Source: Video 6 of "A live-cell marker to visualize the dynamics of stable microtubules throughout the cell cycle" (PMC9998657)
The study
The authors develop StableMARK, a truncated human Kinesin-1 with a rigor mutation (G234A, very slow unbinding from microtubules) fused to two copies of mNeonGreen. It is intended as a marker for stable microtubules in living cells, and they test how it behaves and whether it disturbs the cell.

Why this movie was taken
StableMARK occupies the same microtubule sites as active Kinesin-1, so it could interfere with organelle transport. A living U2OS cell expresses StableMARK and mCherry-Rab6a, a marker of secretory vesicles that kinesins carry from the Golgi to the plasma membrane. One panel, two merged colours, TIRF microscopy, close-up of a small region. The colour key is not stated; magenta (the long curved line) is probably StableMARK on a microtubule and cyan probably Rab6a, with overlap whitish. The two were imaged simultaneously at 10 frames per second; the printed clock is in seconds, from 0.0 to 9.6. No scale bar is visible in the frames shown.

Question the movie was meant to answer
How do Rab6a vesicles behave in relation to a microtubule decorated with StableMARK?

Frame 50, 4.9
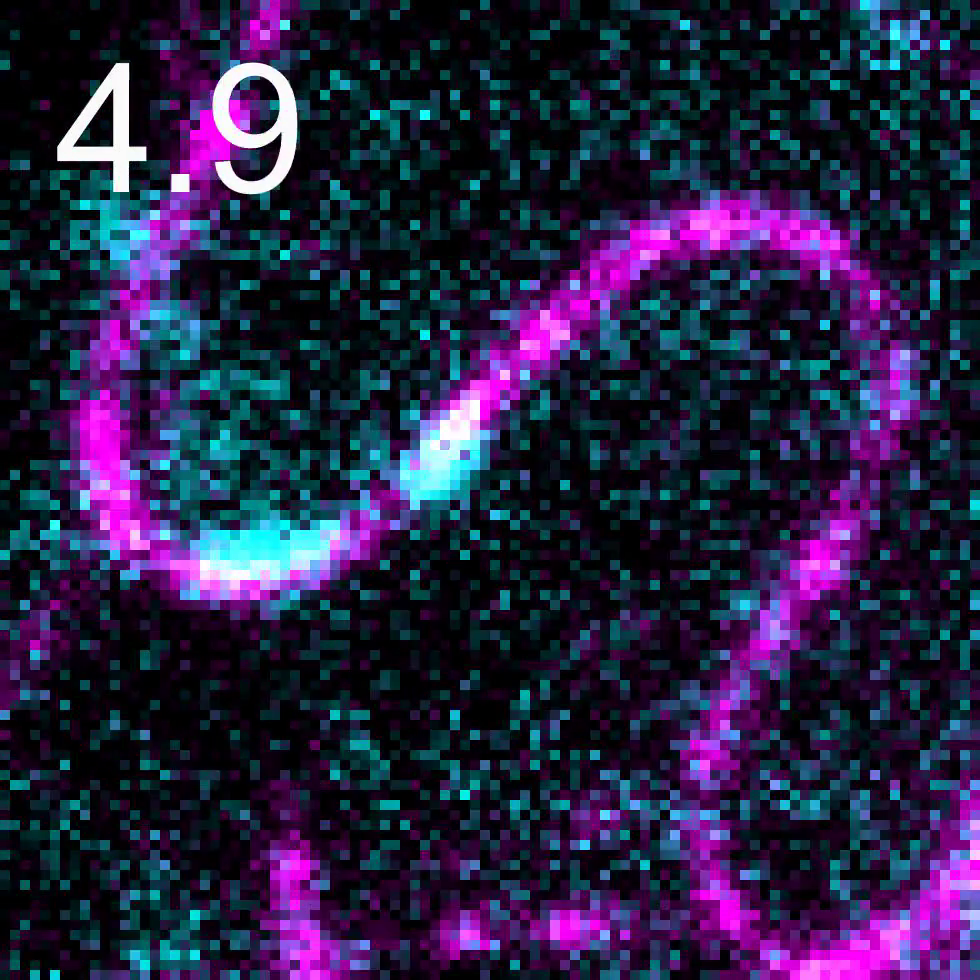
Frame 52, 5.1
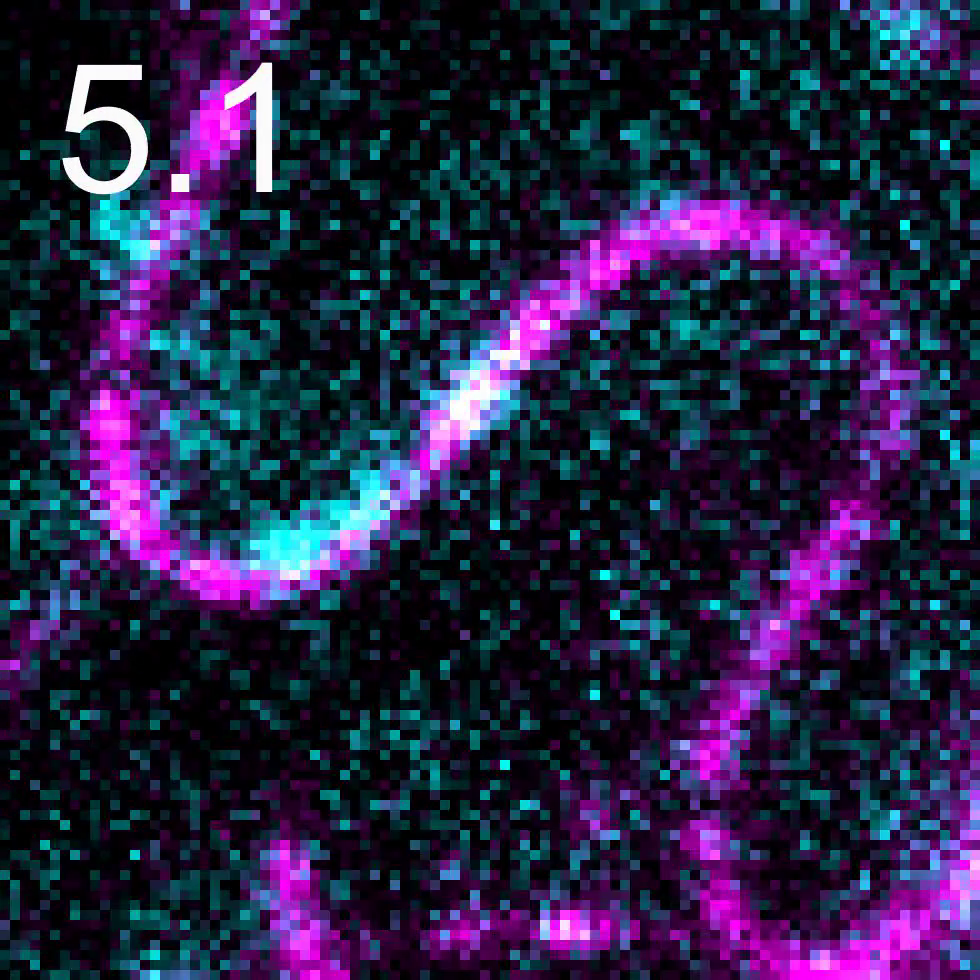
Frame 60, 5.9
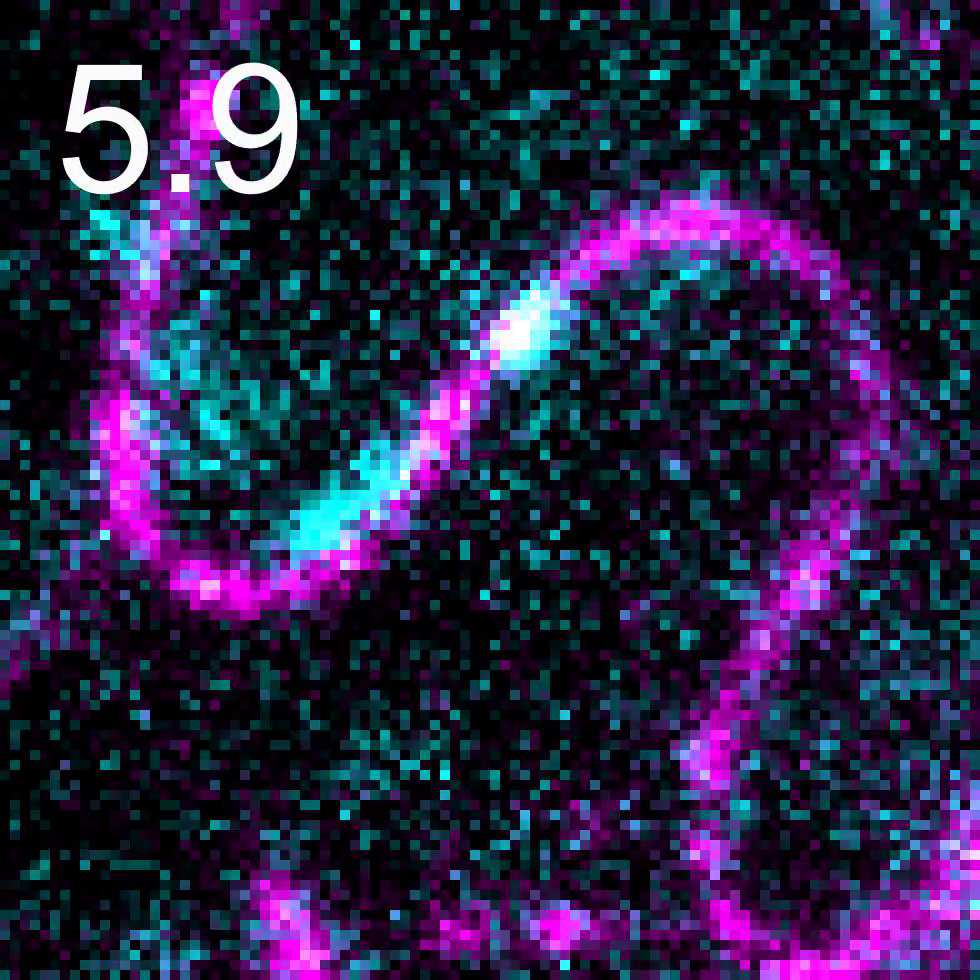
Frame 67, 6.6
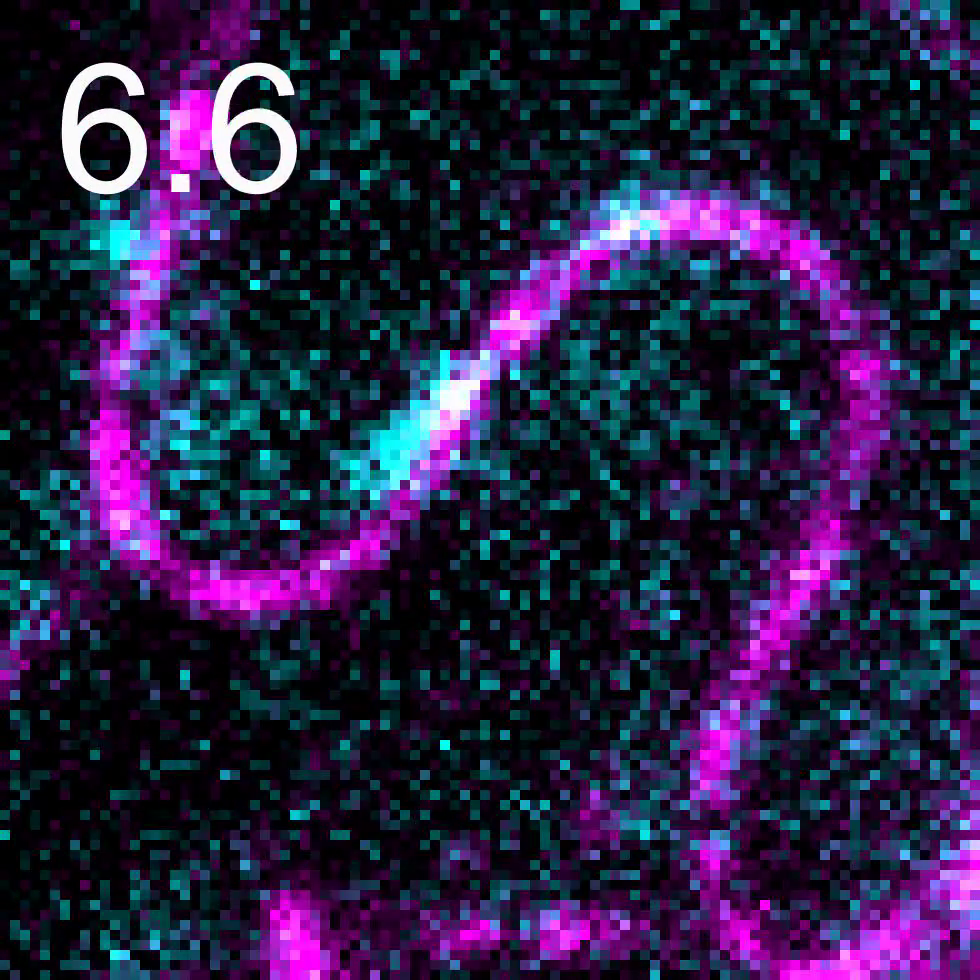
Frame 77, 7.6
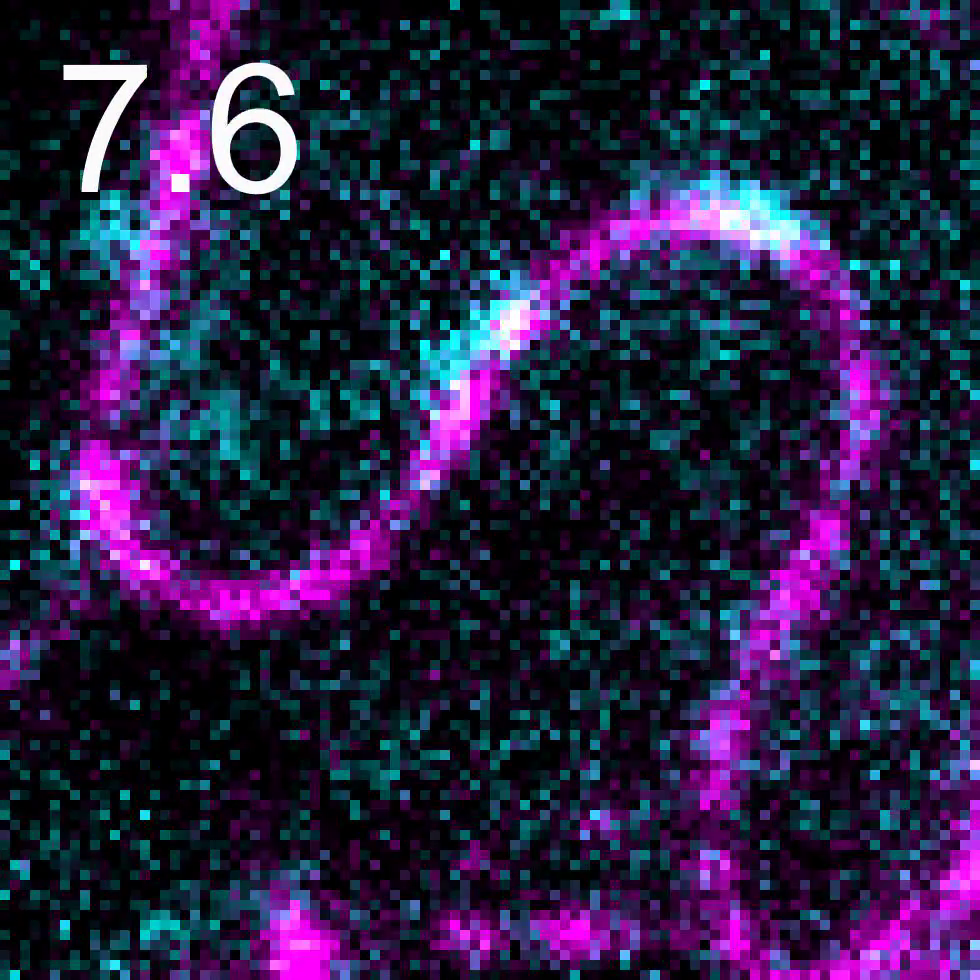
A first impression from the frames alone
Both carriers slow at about the same bright StableMARK patch. Seen: a bright patch of StableMARK lies on the straight stretch from the first second and remains there late in the movie. The front carrier slows on or next to it at about 4.9-5.3 s. The rear carrier makes little headway over or just past the same stretch from about 6.8 to 8.1 s. The notes treated pauses as occurring at different places, but this site may be shared. The first hold also lies on a bright segment. Inference: pauses may follow local rigor-motor density, so StableMARK could be a patchy hindrance without being a general block. Against this, the crest also slows cargo and is not clearly the brightest region, and the patch may be a bundle or crossing.

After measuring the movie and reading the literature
Only the rear carrier stalls at bright patch
Of two vesicle carriers following each other along one marker-coated microtubule, only the rear one stalls on a bright stretch of marker, while the front one crosses it without stopping and makes its own long stop in a dimmer place, so this movie does not show that bright marker causes stops.

Kinesins carry Rab6a vesicles along microtubules that here also bear StableMARK, a locked kinesin-1. The first reader proposed that two successive carriers slow at the same bright StableMARK patch, implying that dense marker hinders traffic locally. The decisive tests, many carriers at varied marker density and on unlabelled tracks, cannot be run on one movie of one filament.

I traced the moving filament in each frame, measured both colours along it, and used the marker's own bands to remove axial movement. The patch is real: two bands 0.7 µm apart persist throughout. One of two carriers stalls on it: the rear, at 0.09 ± 0.07 µm/s from 7.5 to 8.2 s. The front carrier moves at 1.25 ± 0.25 µm/s at the stated time and crosses the whole patch at 0.88 µm/s, against 1.02 before and 1.44 after. Its complete stop, 0.13 µm/s for 1.2 s, comes 1.9 µm further on, where the marker is at the 37th brightness percentile. The two stops are further apart than a carrier's length, the reader's own refutation condition.

A mild effect remains possible. Brightness and slowness correlate weakly in the expected direction (p = 0.10 and 0.30), slowness of the two carriers at matching positions correlates (0.41, nominal p = 0.04), and the first hold lies on another bright segment. Against it, the rear carrier also slows over a dim stretch.

The rear carrier's tail hangs about 0.2 µm beside the filament, most tilted during the stall, and realigns as it moves off. Tilt follows speed inversely (-0.61), though one of three thresholds gave p = 0.07. I had favoured tail restraint, but the restart (8.15 s) is fitted slightly before the realignment (8.3 s), the tail was off axis in an earlier fast run, and the front carrier's tilt shows no such relation. The tilt is seen; its role is untested, and it may be a consequence of movement. Nearly simultaneous stops, a hidden crossing microtubule, and height changes in TIRF also remain open.

The paper plots this movie as a kymograph (Fig 5E) but reports only that transport occurs and that cell-wide speeds match control. A referee raised roadblocks; the reply gave speed distributions. Other listed movies contain no cargo with StableMARK; Videos 2 and 4 show that patchy marker is usual. Obstacles impeding single kinesin-1 while teams pass them, and cargo pausing at steric obstacles in cells, are known. This is an ordinary stop-and-go example, with one uncaused detail in one carrier.

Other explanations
1. Local rigor-motor roadblock (first reader), about 20%. For and against as above; also the rear slows over a dim stretch. The nominal p = 0.04 is one of several tests on two smoothed tracks.

2. Shared timing, about 15%. Both carriers are nearly stationary during 7.5-8.2 s at different places. Speed correlation peaks at 0.56 when the front is compared with the rear 0.4 s earlier, 0.41 at zero lag. No null was run for it. The rear restarts at about 8.2 s, the front at about 8.8 s.

3. Bend or geometry. The front stops just past the crest; the first hold is at a bend near a branch or crossing filament. The rear stall is on the nearly straight part. The front carrier's sideways position does follow its speed (about 1 px to one side when slow; 0.78, none of the circular shifts as extreme), but this coincides with the crest, so curvature or tracing bias is not separated.

4. Hidden crossing microtubule or bundle at the patch: cannot be excluded without tubulin. In Video 2 bright StableMARK occurs near and away from crossings (by eye).

5. Imperfect brightness measure. The far arm (s = 112-136) rose from about 73 to 120-165 while the patch stayed at 183-212, compatible with a height change in TIRF (inference). The percentile of the front's stop depends on this: the adjoining arm was dimmer early than late.

Rivals are not exclusive and the percentages need not sum to 100.

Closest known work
Nearest, PMC9998657 (source, opened): already plots this kymograph. Left as new: only the position-by-position comparison of 2 carriers, which is mostly negative, and the tilt of one carrier.
PMC6783262 (opened): in vitro, single kinesin-1 fails at obstacles but teams bypass them. Small obstacles, in line with a cited rigor-kinesin study (Schneider 2015), cause detachment rather than extended pauses; motors carrying a rigid quantum-dot cargo pause at bulky obstacles. Same: motor meeting obstacles. Differs: purified proteins, single-molecule control.
PMC5482975 (opened): endolysosomes pause at microtubule intersections when vesicle size matches the spacing; off-axis motion correlates with steric obstacles. Same: off-axis cargo and pauses in cells. Differs: other organelle; obstacle seen by super-resolution.
PMC7710357 (opened, passages): Rab6 vesicles driven by KIF5B and KIF13B; longer runs without KIF5B possibly reflect obstacle sensitivity. Differs: no local obstacle density on the track.
PMC12937800 (opened, passages): intermittent run-and-pause motion is a hallmark of cargo transport.
PMC6904222 (search abstract only): kinesin-1 teams overcome roadblocks.

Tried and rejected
Shared complete stop at the patch: rejected (1 of 2 carriers). Registered kymographs, speed by position and circular-shift nulls gave no clear brightness relation; same-place front/rear correlation was nominally p = 0.04 and is not dismissed. The two real stops served as positive controls for the tracker.

Tail release as the trigger of the restart: tested in a check and not supported by order (restart 8.15 s, realignment 8.3 s; both use different models, hinge and step, so an offset of 0.1 s is near resolution). My first reading gave it about 45%; I lowered it to 20%.

Bleed-through rejected as the source of the patch. Position fits agree with centroids (front 0.02 ± 0.19 px, rear -0.15 ± 0.79 px). No frame exactly repeats the one before. Channel misregistration is unlikely to explain a 3 px tail offset, since the front carrier and the rear carrier after release sit within about 1 px of the filament.

